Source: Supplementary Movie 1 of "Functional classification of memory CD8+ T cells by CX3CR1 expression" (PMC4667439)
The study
The authors sort memory CD8+ T cells of mice and humans by whether they carry CX3CR1, and compare the groups in function, gene and protein expression, and behaviour in tissue.

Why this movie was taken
It is part of the study of memory cells inside lymph nodes. A popliteal lymph node of a living, anaesthetised mouse was surgically exposed and filmed by two-photon microscopy, in the interfollicular area according to the methods. The mouse carries tdTomato-expressing OT-I memory CD8+ T cells (specific for ovalbumin) with a GFP reporter for CX3CR1, 41 days after immunisation with ovalbumin, poly I:C and anti-CD40. An opening title card gives the colours: red, GFP-negative (CX3CR1-negative) cells; green, GFP-positive (CX3CR1-positive) cells. Single panel. The methods give a 57 µm z-stack in 3 µm steps every 40 s; the printed clock (h:mm:ss) ends at 0:59:20. No scale bar is visible in the frames checked.

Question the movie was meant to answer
How do CX3CR1-negative and CX3CR1-positive memory CD8+ T cells move within the lymph node, and does their movement differ?

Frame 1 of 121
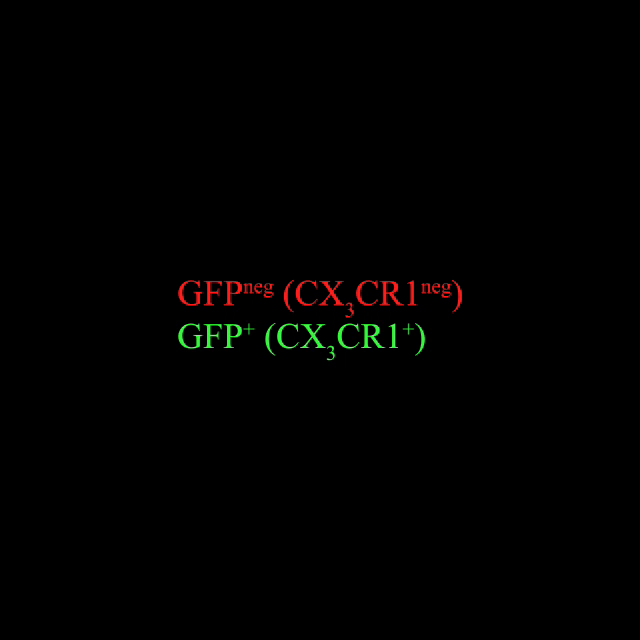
The system is a pool of ovalbumin-specific OT-I memory CD8+ T cells living in a mouse popliteal lymph node, 41 days after immunisation, when the effector response should have contracted and left resting memory cells. All of these cells carry tdTomato. GFP adds a readout of Cx3cr1 gene activity, so it marks cells expressing the fractalkine receptor, though it does not show receptor engagement.

From other work, T cells in lymph nodes crawl by amoeboid, actin-driven motion, typically around 10 µm/min, along the fibroblastic reticular network, with CCR7 and its ligands CCL19 and CCL21 supporting their speed. This wandering lets them scan dendritic cells for antigen. The interfollicular area, between B-cell follicles, is a place where memory cells can meet antigen arriving in lymph. CX3CR1-negative memory cells are generally more central-memory-like, while CX3CR1-positive cells are more cytotoxic and often favour blood and peripheral tissue.

The experiment asks whether the two subsets, sharing one antigen specificity and one tissue, patrol differently in speed, path or confinement. This opening card only defines the GFP-negative and GFP-positive identities. No cell is visible yet, so the abundance, shape and motility of either subset remain to be seen.

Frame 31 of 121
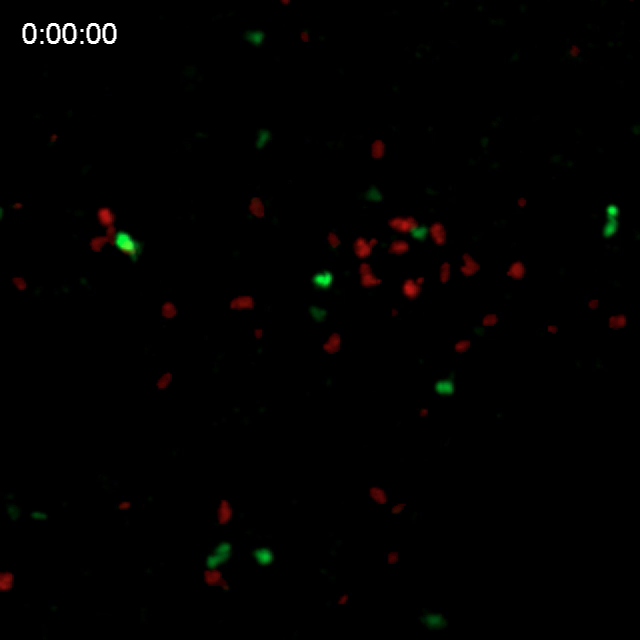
Both memory subsets share this stretch of node at the start of recording, so residence in the lymph node is not exclusive to CX3CR1-negative cells. GFP-negative cells outnumber GFP-positive ones by roughly two or three to one, fitting the known bias of central-memory-like cells toward lymph nodes. About ten GFP-negative cells form a loose group mid-field, with GFP-positive cells in and beside it. A shared stromal or dendritic-cell niche could gather them, but neither is labelled, and chance remains possible.

GFP brightness varies widely among the positive cells, probably reflecting graded Cx3cr1 expression as well as depth in the tissue. Many GFP-negative cells are elongated or carry small protrusions, as crawling lymphocytes do, while several GFP-positive cells look more compact, though some are elongated or lobed. Apparent contacts between subsets may be cells overlapping at different depths. The clock reads zero, so shape only hints at motility; no movement has yet been shown.

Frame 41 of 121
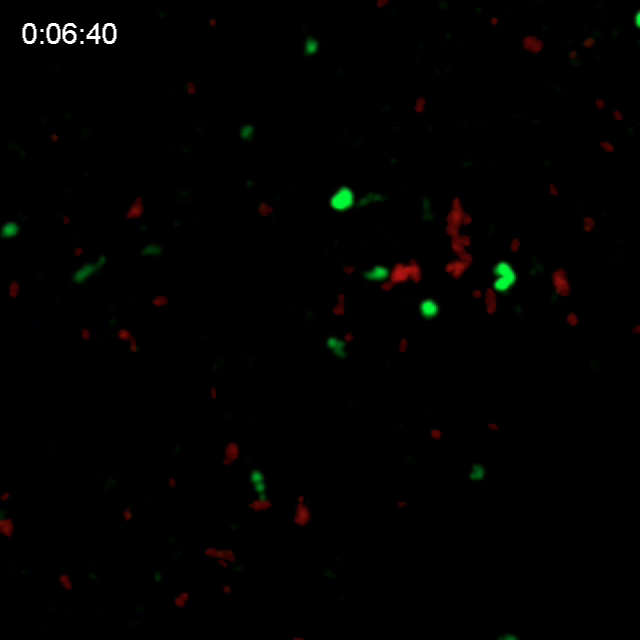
Both memory subsets are actively crawling, so the compact shape of some GFP-positive cells did not mean they were stationary. The bright GFP-positive cell left of the central group travels steadily toward the upper node, then turns; another enters the group from its far side, stretching and then bending. Both cover roughly a cell length per minute, compatible with amoeboid, actin-driven patrol steered around unseen stroma. A third GFP-positive cell lingers beside GFP-negative neighbours for about five minutes, then elongates and moves off, as in a brief pause, perhaps to scan a dendritic cell.

The GFP-negative group rearranges between successive frames, ending with several cells in a chain. Cells keep passing through or re-forming contacts, hinting at a shared stromal path, though individuals there cannot be followed reliably. GFP signal rises or falls within minutes in several cells, too fast for Cx3cr1 reporter turnover, so depth probably explains it. No clear speed difference between subsets emerges yet.

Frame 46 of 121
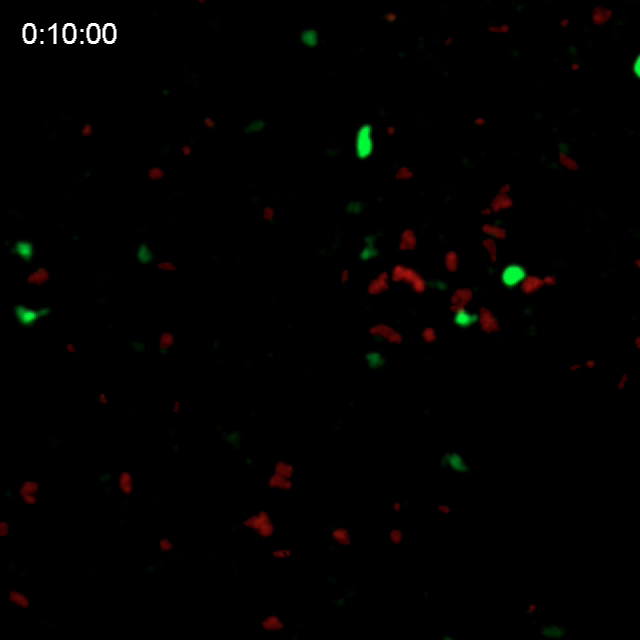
The GFP-negative group spreads out, showing that its close contacts last only minutes. The chain and the tight cluster seen at 6:40 break into about a dozen separate, mostly elongated cells by about 9 min, yet they remain in the same part of the node. This looks more like busy traffic through a shared area than lasting cell-to-cell adhesion, though what holds them near one another is unlabelled.

CX3CR1-positive cells now differ among themselves. The bright cell above the group keeps crawling toward the upper node, covering about three body lengths in 3 min 20 s and slowing toward the end. Another at the far left travels a similar distance, trailing a thin tail like a uropod. By contrast, the bent cell straightens, rounds up and hardly advances, probably a pause in its search or a contact with an unseen dendritic cell. A GFP-negative cell comes alongside, but overlap in depth could mimic contact. Such stop-and-go variation within one subset still prevents a fair speed comparison by eye.

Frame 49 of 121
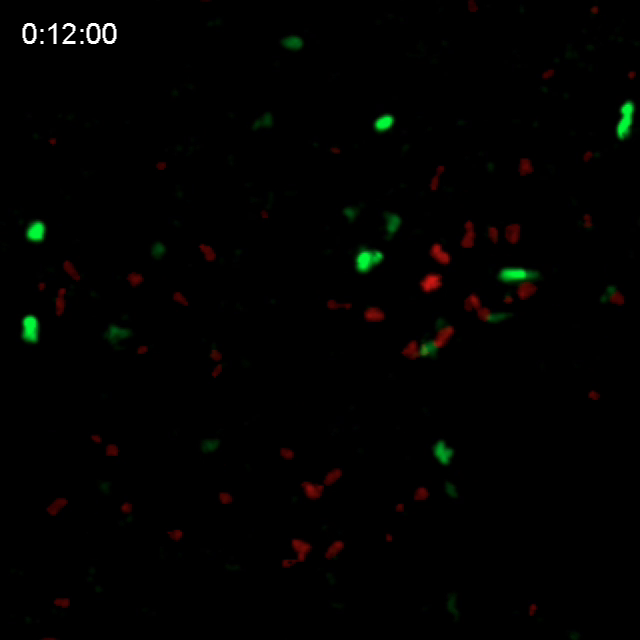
Stop-and-go patrol continues, and the CX3CR1-positive cells again behave as individuals. The bent cell that had rounded up at the edge of the group stays put for two more minutes, but it is not inert: it becomes a teardrop, then two lobes, then a stretched cell with a tail. Its actin cortex is probably probing without gaining net traction. A GFP-negative cell stays close by, which fits a shared stop, perhaps on an unseen dendritic cell, though depth overlap could mimic contact.

The cell above the group slows further, pulling in its trailing tail, rounding and turning after less than a body length of travel. By contrast, one GFP-positive cell moves steadily from below into the group, and another crawls down the right edge. A bright cell appears beside the group within one 40 s interval, so it probably entered from another depth rather than switching on Cx3cr1.

GFP-negative cells keep rearranging, often too much to follow individually, so no subset difference in speed can be judged.

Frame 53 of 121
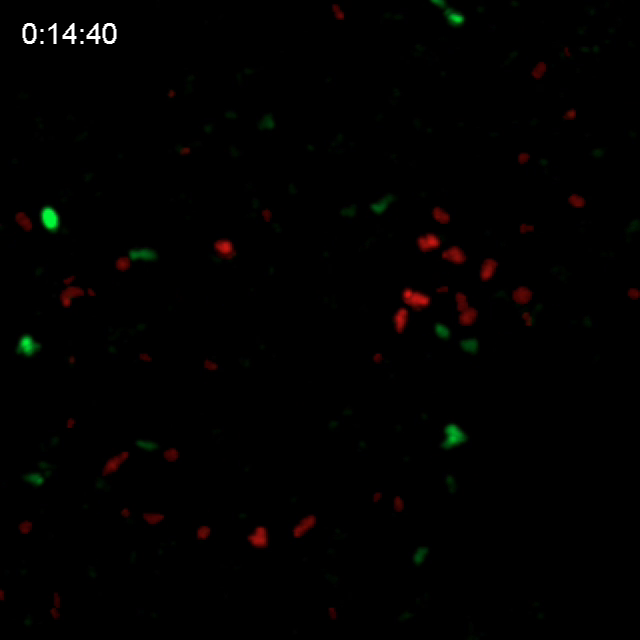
The evidence for pausing now extends to both subsets. In the central group, two bright CX3CR1-negative cells hold nearly the same places, shifting by about a body length or less from 12:40 to 14:40 while rounding, elongating or forming lobes. The CX3CR1-positive cell just below the group behaves similarly: it curves, stretches into two lobes and bunches up again with little net advance. Such deformation without travel probably reflects an active cortex with little traction, perhaps during scanning of unseen dendritic cells.

Overlap between a dim CX3CR1-positive cell and GFP-negative neighbours resolves by about 14 min, arguing against a stable pairing. The two bright GFP-positive cells beside the group both vanish by 12:40, including the one that had paused there, and the cell above fades over the next minute. They probably left the imaged depth, or the tissue shifted; receptor loss would be far slower. The right-edge cell bends and exits, so such truncated tracks limit any comparison of speed.

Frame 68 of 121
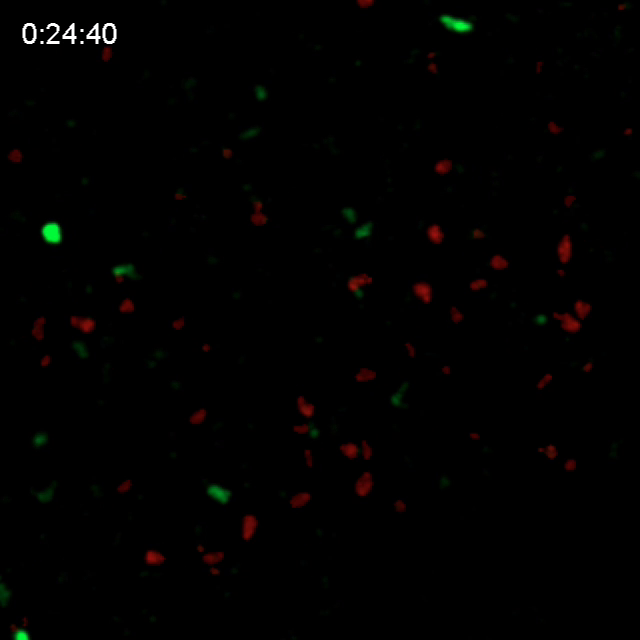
A first hint of different behaviour appears: over these ten minutes several CX3CR1-positive cells stay confined, while the CX3CR1-negative cells keep reshuffling. The brightest GFP-positive cell, near the left edge, remains compact and within about a body length of its starting place. A dimmer one toward the centre from it also lingers, so local behaviour is not limited to bright cells. The cell near the top makes an excursion of over two body lengths, moving away by 20:00 and returning by 24:40, as if searching a small territory. Retention by an unseen dendritic cell or stroma is possible.

Confinement is neither universal nor lasting. The bright cell below the brightest one reshapes in place until about 20:00, then crawls out across the left edge by 22:40. A GFP-positive cell beneath the group crawls about three to four body lengths between 16:00 and 21:20, then disappears, probably into another depth.

GFP-negative cells form transient clumps, the last at 21:20, then spread widely by 24:40. The nearly fixed GFP-positive cells argue against sideways tissue drift, so this dispersal is probably real migration. Individual GFP-negative tracks remain ambiguous, so a subset difference is only suggested.

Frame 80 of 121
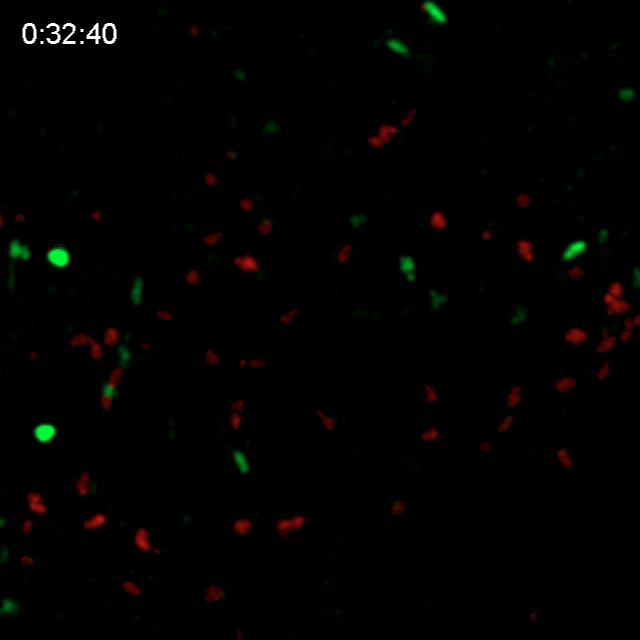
Confinement of some CX3CR1-positive cells now looks more sustained, and it takes different forms. The brightest cell near the left edge shifts only about a body length in eight minutes. Well below it, a different CX3CR1-positive cell from the one that left across the edge also stays put. It brightens by 26:00, fades and looks split or crescent-shaped between 28:00 and 29:20, then is bright and round again at 30:00. Changes reversing this fast, without displacement, probably reflect depth or signal more than Cx3cr1 induction or true reshaping. Another, in the lower part of the node, actively crawls: it moves up with a uropod-like tail trailing, turns by 31:20 and loops back, so motility yields little net displacement. At the right, a GFP-positive cell apparently advances two to three body lengths after 28:40, so confinement is not a rule.

CX3CR1-negative cells continue to redistribute. One overlaps the brightest GFP-positive cell at 28:40 and 30:00, but no overlap remains by 31:20, which fits a passing encounter or depth overlap. A crowd persists near the right edge while rearranging, so the subset may also have local haunts. Bright, slow cells are easiest to follow, biasing this comparison.

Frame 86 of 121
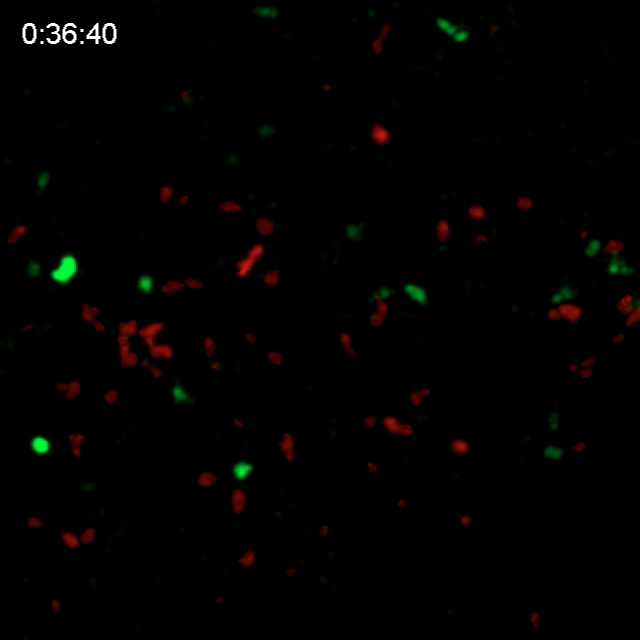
Confinement continues in several CX3CR1-positive cells, but they are not inert. The brightest, near the left edge, has stayed local for over 20 minutes; it now changes from round to elongated and, by 36:40, kidney-shaped, probably reflecting cortical remodelling without much traction. The bright cell beneath it barely shifts; its dimming at 35:20 reverses within 40 s, so it is not a reporter change. Farther into the tissue, another pulls in a curved tail, rounds up and stays while CX3CR1-negative cells pass close below, perhaps sharing an unseen path.

A dimmer CX3CR1-positive cell instead crawls roughly three body lengths from the left-hand GFP-negative group, turns and slows after 34:40. Local retention therefore does not define the whole subset.

CX3CR1-negative cells bunch tightly by 34:00, separate, then form a curved cluster by 36:40. This repeated traffic through one area fits preferred stromal or dendritic-cell sites, without requiring stable adhesion. The subset contrast remains suggestive, because identities within the crowd are uncertain.

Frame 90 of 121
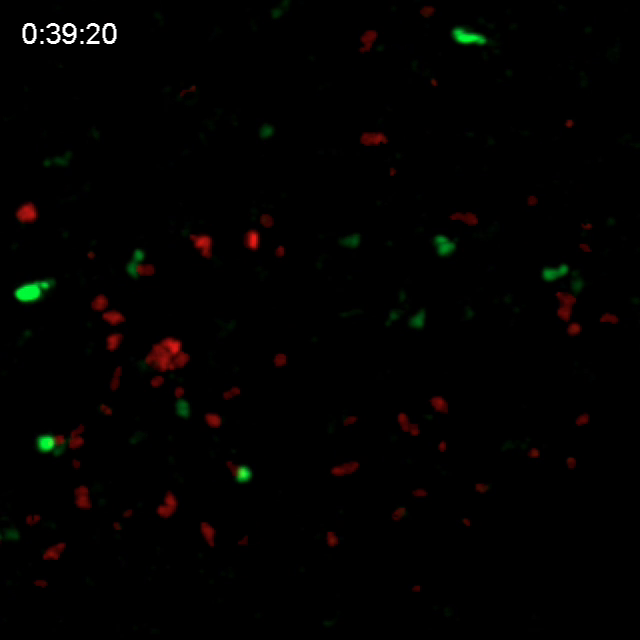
Confinement of the brightest CX3CR1-positive cell now looks temporary. After more than 20 minutes near one place, it changes from kidney-shaped to elongated and shifts about one and a half body lengths toward the left edge, at a fairly even pace from 36:40 to 39:20. That argues against permanent immobility or damage, though what released it is unlabelled. A dimmer CX3CR1-positive cell beside it meets it by 38:00 and is then no longer seen separately; at 39:20 a thin process projects from the opposite side. This could be a uropod, a sign of front-rear polarity, or the dimmer cell crawling past.

Two other bright CX3CR1-positive cells, below it and farther into the tissue, remain round and nearly fixed while CX3CR1-negative cells come alongside. Another overlaps a CX3CR1-negative cell from 37:20, then stretches into two lobes; this could be contact or overlap in depth.

CX3CR1-negative cells beside them regroup within single 40 s intervals: the curved cluster becomes a row by 38:40, then a tight ball of probably several cells at 39:20. Their repeated gathering at this spot strengthens the case for a local attraction site, perhaps a dendritic cell.

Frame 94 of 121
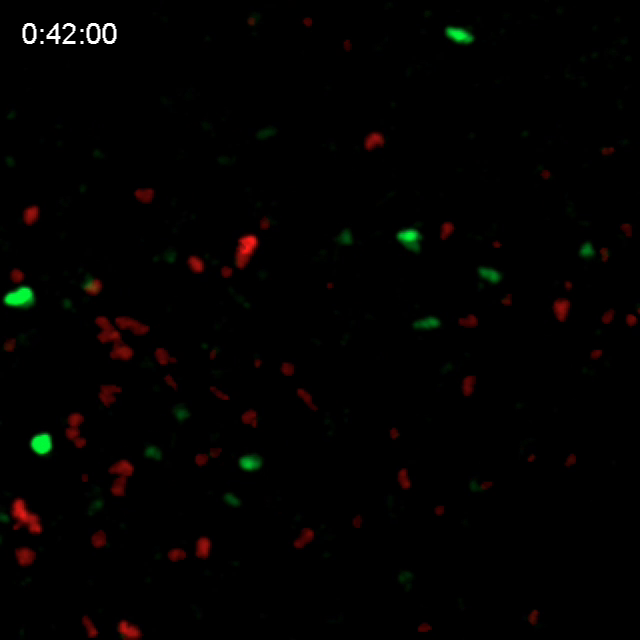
The tight ball of CX3CR1-negative cells comes apart within about two minutes, again arguing for brief gathering rather than lasting adhesion. It sprouts arms by 40:00, becomes a curved chain by 41:20 and resolves into a few elongated cells close by at 42:00. A new clump forms near the lower left, so any attraction site is probably not unique. One bright CX3CR1-negative cell above them stays within about a body length, showing that local pausing is shared.

CX3CR1-positive cells still split into two behaviours. The three brightest at the left and below reshape with little advance. Toward the right, one crawls about three body lengths, faster after 40:40, and another covers about two, so expressing CX3CR1 does not preclude fast patrol.

The process beside the leftmost cell draws out into a thin bridge at 40:40, then separates and moves off as a dimmer CX3CR1-positive cell by 42:00. It was therefore probably a neighbour crawling past, not a uropod, and a brief meeting within the CX3CR1-positive subset.

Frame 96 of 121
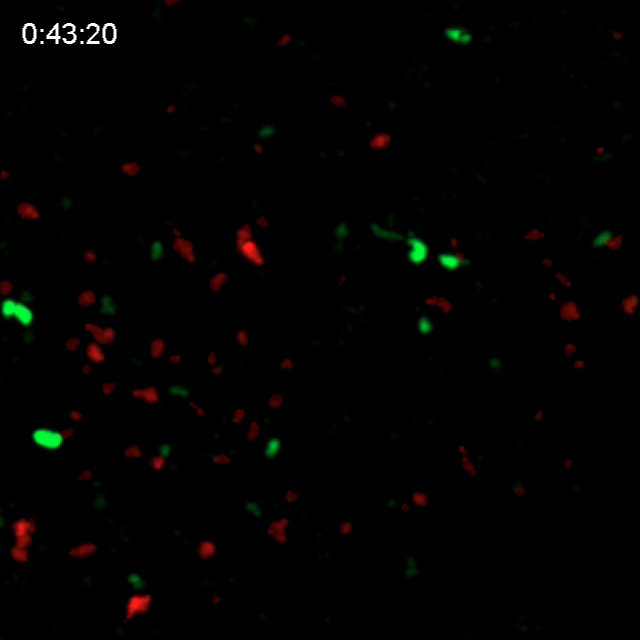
The CX3CR1-positive cells keep mixing local pausing with short bursts of crawling. In the right half of the node, one advances one and a half to two body lengths toward a brighter CX3CR1-positive cell, nearly closing the gap, while that cell bends into a hook and shifts less than a body length. A shared path or dendritic cell could bring them together, though this may be chance. The thin process behind the hook could be a stretched tail or a dimmer second cell. Below the left-hand group, another moves about a body length, mostly before 42:40, with a uropod-like tail behind it, then slows. The brightest cells at the left and near the top change shape but stay local.

CX3CR1-negative cells continue rearranging on the left, while the lower-left clump persists, becoming a column by 43:20. The lingering bright CX3CR1-negative cell rounds, then elongates along a new axis without leaving. One overlap between subsets separates within 80 s, consistent with passing traffic rather than stable pairing.

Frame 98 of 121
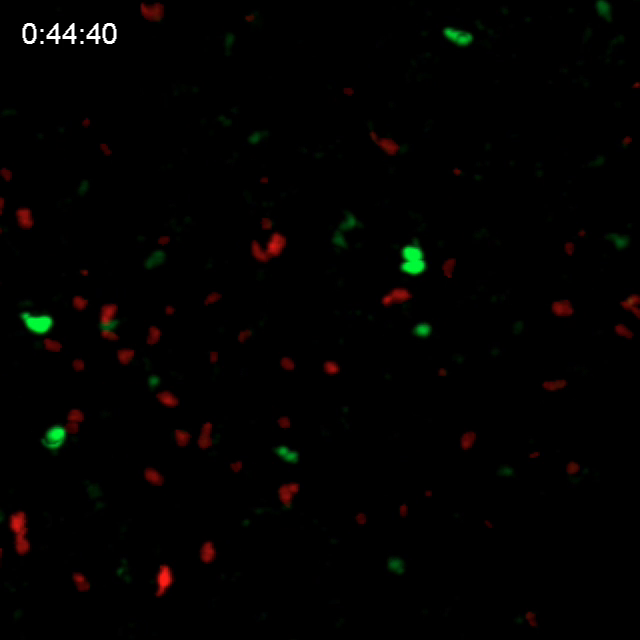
Two bright CX3CR1-positive cells meet in the right half of the node. The mobile one does the travelling, stretching across the gap by 44:00, while the hooked one holds its place; by 44:40 they lie as two rounded bodies side by side. A shared stop, perhaps an unseen dendritic cell, could hold both, but overlap in depth could mimic contact. The thin process behind the hooked cell was probably a dimmer CX3CR1-positive cell, because it now lies well apart.

The leftmost bright cell shifts about a body length inward from the edge, so its confinement is again loose, whereas those below it and near the top mainly reshape.

Among CX3CR1-negative cells, the lingering bright one resolves into two bodies by 44:00, so it may have been two cells. Another below sprouts branches, then elongates and advances over a body length, as in choosing a new front. The lower-left clump persists, showing that local retention is not limited to one subset.

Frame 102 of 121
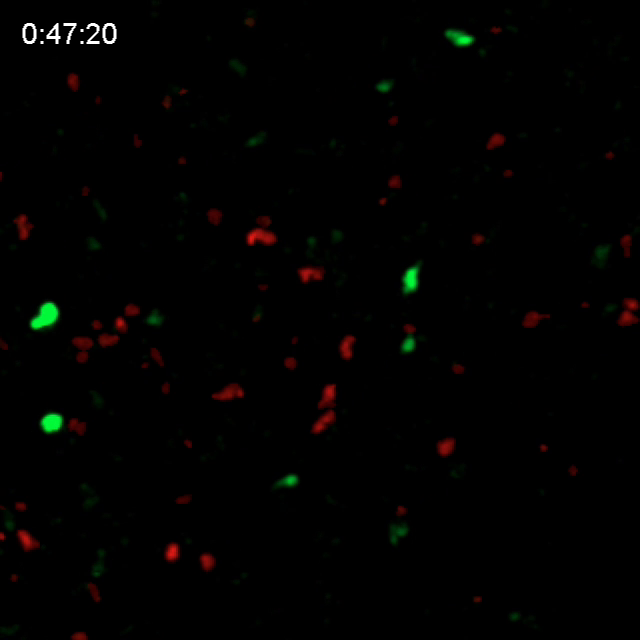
The meeting of the two bright CX3CR1-positive cells proves brief. They lie side by side at 45:20, but only one body is visible from 46:00, and it stretches lengthwise without travelling far. The partner probably left the imaged depth or slid behind it, so a durable pairing is not supported.

Encounters between subsets are equally fleeting. A dimmer CX3CR1-positive cell, overlapping CX3CR1-negative cells at the left, pulls away about two body lengths, mostly from 45:20 to 46:40, then slows, while those neighbours regroup into a cluster. Below the centre, a CX3CR1-negative cell appears to pass a CX3CR1-positive one in the opposite direction, then draws up end to end with a slower CX3CR1-negative cell. Such two-way traffic fits scaffold-guided crawling, though the stroma is unlabelled.

The bright CX3CR1-positive cells at the left and top still mainly reshape in place. The lower-left CX3CR1-negative clump largely breaks up by 47:20, so its retention lasted only minutes, considerably less than theirs.

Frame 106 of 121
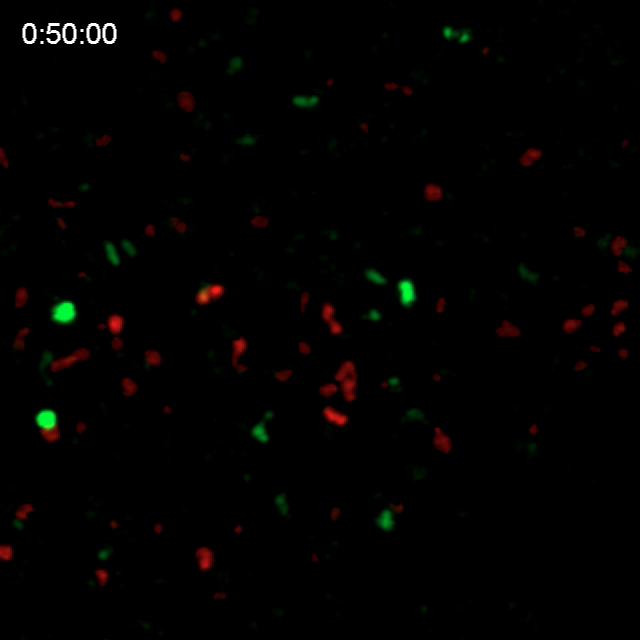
CX3CR1 expression still fails to predict one mode of movement. Toward the upper node, one CX3CR1-positive cell crawls steadily about three body lengths in 2 min 40 s, a normal patrol for a lymph-node T cell, while the bright ones at the left and right of the field mostly reshape. The leftmost rounds up and shifts about a body length inward, so its confinement is loose.

The subsets also converge. A bright CX3CR1-negative cell straightens from an arch by 48:40, then crawls toward a dimmer CX3CR1-positive cell approaching from the other side; their signals overlap at 50:00. Another CX3CR1-negative cell slides in beside the fixed lower-left CX3CR1-positive cell and hugs it from 48:40 onward. Both may share unseen dendritic cells or stromal strands, but depth overlap remains possible.

CX3CR1-negative cells left of centre bunch at 48:00 and scatter within 80 s, while those below centre form a new clump by 49:20, again suggesting recurrent, transient gathering.

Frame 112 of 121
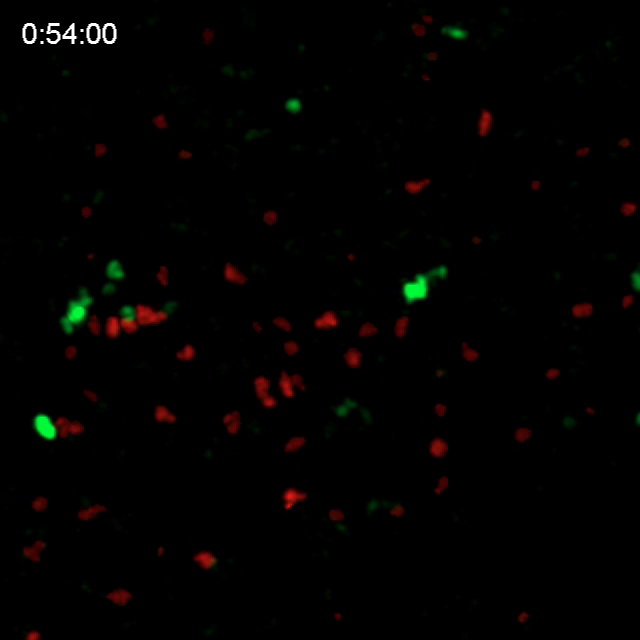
The CX3CR1-negative clump below the centre runs through its whole cycle in a little over three minutes from its formation: it tightens into a rosette at 51:20, frays into a line by 52:00 and spreads into separate cells from 52:40. A dimmer CX3CR1-positive cell crawls in from the left, overlaps a CX3CR1-negative cell at 52:00 to 52:40, and ends up on the far side as the cluster loosens, having covered roughly five body lengths in four minutes. Both subsets may be using the same unseen dendritic-cell or stromal site, though depth overlap could mimic contact.

A mixed gathering forms beside the leftmost bright CX3CR1-positive cell, where CX3CR1-negative cells line up from 52:00 and dimmer CX3CR1-positive ones join. The bright cell turns from round to branched, partly perhaps because of overlapping neighbours. The right-hand bright cell also looks branched without leaving, after a dimmer CX3CR1-positive cell draws alongside.

Cross-subset encounters differ in length. The overlap seen at 50:00 resolves by 52:00. By contrast, the cell hugging the lower-left CX3CR1-positive cell appears to slide round to its side and is joined by a second by 52:40, so a CX3CR1-negative neighbour lies close against it throughout, more than five minutes since 48:40. A shared stop could hold them, but identities between frames are not certain.

